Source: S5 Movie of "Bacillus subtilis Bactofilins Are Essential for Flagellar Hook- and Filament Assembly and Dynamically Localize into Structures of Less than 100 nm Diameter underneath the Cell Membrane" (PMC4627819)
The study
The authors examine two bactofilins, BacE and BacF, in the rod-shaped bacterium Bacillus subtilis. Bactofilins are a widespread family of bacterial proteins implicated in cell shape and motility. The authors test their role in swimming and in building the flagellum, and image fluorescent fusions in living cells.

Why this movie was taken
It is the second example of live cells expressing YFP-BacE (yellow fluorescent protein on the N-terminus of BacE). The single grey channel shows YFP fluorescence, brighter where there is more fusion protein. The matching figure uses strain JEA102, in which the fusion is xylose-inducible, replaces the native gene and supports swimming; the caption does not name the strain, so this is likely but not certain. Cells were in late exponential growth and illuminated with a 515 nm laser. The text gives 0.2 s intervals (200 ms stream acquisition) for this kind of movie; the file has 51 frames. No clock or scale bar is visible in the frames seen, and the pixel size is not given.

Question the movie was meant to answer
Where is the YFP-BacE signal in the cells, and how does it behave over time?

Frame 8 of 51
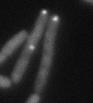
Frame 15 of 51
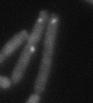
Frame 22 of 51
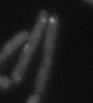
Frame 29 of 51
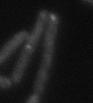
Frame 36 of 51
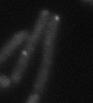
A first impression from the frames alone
The mid-body BacE cluster runs to mid-cell and then hovers there for about 8 s. By eye, the cluster starts about 0.7 of the way along the rod from the far pole, reaches about mid-length by frame 8, and stays between roughly 0.48 and 0.60 of cell length through frame 48, a range of about one cell width. This corrects the earlier reading that it roams farther than the neighbour's polar cluster: after 1.4 s their ranges along the cell look similar. Frame-to-frame steps along the axis are often several times smaller than this range, so about 40 free steps should probably have carried it farther. A gap between segregated nucleoids, or weak affinity for the future division site, would trap a large assembly at mid-cell, just as the DNA-free pole could trap the neighbour's. One cluster in one cell could do this by chance, and motion blur inflates apparent steps.

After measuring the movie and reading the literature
BacE cluster lingers at mid-rod, as published
A glowing cluster of the protein BacE moves to the middle of one long bacterial rod in about 1.4 seconds and wobbles there for about 8 seconds, a pattern the authors already describe, and why it stays there was not tested.

First, what could not be tested: no DNA, membrane or divisome marker was imaged, so why BacE lingers at mid-rod is open. What follows is what was seen.

BacE is a bactofilin that, in this strain, is needed to build the flagellar hook and filament. In 1 cluster of 1 rod, the reported event is real. The cluster lies at 0.69 of the rod's length in frame 1, reaches 0.50-0.52 by frames 7-8, and then stays between 0.49 and 0.62 through frame 48, about 8 s. That is 10 pixels, roughly one cell width. The polar cluster next door covers 9 pixels, so the first reader's comparison holds. Drift is at most 0.3 pixel.

Is it confined? The axial mean squared displacement flattens. Against that, it is highest at the longest lag, successive steps are uncorrelated (-0.03), and a free walk stays this tight in 1-12% of simulations with modest localisation error, and 8-45% with 1.0-1.2 pixel error. The window was chosen after the fact. Static BacF foci did not settle the error: their median jitter was 0.77 pixel per axis, with a wide spread.

Other movies disagree with each other. In S4, 4 of 8 foci dwell at mid-rod and 4 at poles. In S8, 3 of 3 usable foci wander over a third or more of the rod. Overall 5 of 13 dwell at mid-rod, 5 at a pole and 3 wander. Dwell is common, not general.

The place is informative. Fig 6A shows these same cells with a tick that I project onto the dwell position. Its legend does not define the tick, but such lines mark septa in Fig 4A, and the diffuse signal drops nearby once the cluster has faded. The rod may therefore be a dividing pair, with the cluster at a nascent pole. No waist is visible, and the cluster crosses both tick and step, so a closed wall is less likely. A gap between chromosomes is plausible but is inference.

Little is new. The Results say BacE frequently localises to the cell centre for several seconds and cite this movie; Fig 6A follows this cluster with triangles. Confinement of diffusing aggregates by nucleoids to poles and mid-cell is known in E. coli (PMC3636022), and nucleoid exclusion of a large enzyme particle in B. subtilis (PMC8414670). What remains is a small measurement of axial range in one cell.

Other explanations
1. Unconfined diffusion that stayed by chance (about 25%). For: 3 of 3 usable S8 foci wander, step autocorrelation -0.03, P 0.05 uncorrected and up to 0.45 with 1.2 px error, window chosen afterwards. Against: MSD flattening in S5; 4 of 8 mid-rod dwells in S4. 
2. Closed septum with the cluster held in the end of the lower daughter cell (about 20%). For: tick at mid-rod; cluster never goes past about 37 px; the upper and lower halves have unequal diffuse signal (ratio 1.14 rising to about 1.30). Against: the cluster passes from 52 to 37 px and spends time on both sides of the tick and the intensity step; no waist; a neighbour touching the upper half contaminates the ratio. 
3. Specific affinity for the divisome or basal bodies (about 10%). For: the paper reports sub-second arrests at FliM sites. Against: the cluster keeps wobbling by about 2 px per frame; no marker in this movie. 
4. Drift or spliced frames: excluded.

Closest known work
Nearest: PMC4627819 (source, opened) states the several-second cell-centre localisation for this movie. What is left as new is only a measurement: the 10 px axial range of one cluster and its likeness to a polar cluster (9 px). PMC3636022 (opened passages): E. coli protein aggregates diffuse passively, are confined along the long axis to nucleoid-free space, and accumulate at poles and mid-cell; same proposed mechanism, different species and protein. PMC8414670 (opened passages): B. subtilis RibH particles show nucleoid occlusion and confined motion; the paper names poles and future division sites between segregated nucleoids as likely spaces; different protein. PMC13649987 (opened passages): BacR foci are membrane-bound and static when bactofilins are present; BacE dwell at mid-cell not treated in the passages returned. PMC9103452 (opened passages): repeats that BacE is highly mobile. PMC4323232 (abstract only): TnaA foci at mid-cell or one pole in E. coli.

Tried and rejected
Septal constriction from the width profile: no clear waist (10-10.5 px throughout; the 28-34 px stretch is spoiled by the touching neighbour). Upper/lower bleaching difference as proof of two compartments: rates 0.145 and 0.194 per s, but neighbour overlap makes it suggestive only. A sharp barrier at 37 px: conflicts with the late intensity step at 40-46 px. Track of the upper spot in rod A: jumped to rod B's spot after frame 6 and was discarded. S8 green and red tracks: unreliable from saturation and overlay. Nucleoid shadow in diffuse signal: weak dip near 56-64 px, not decisive. Limits of my tracking: cell ends in S4 and S8 were set by eye, and linking radii of 6-7 px (S4, S5) favour short steps.

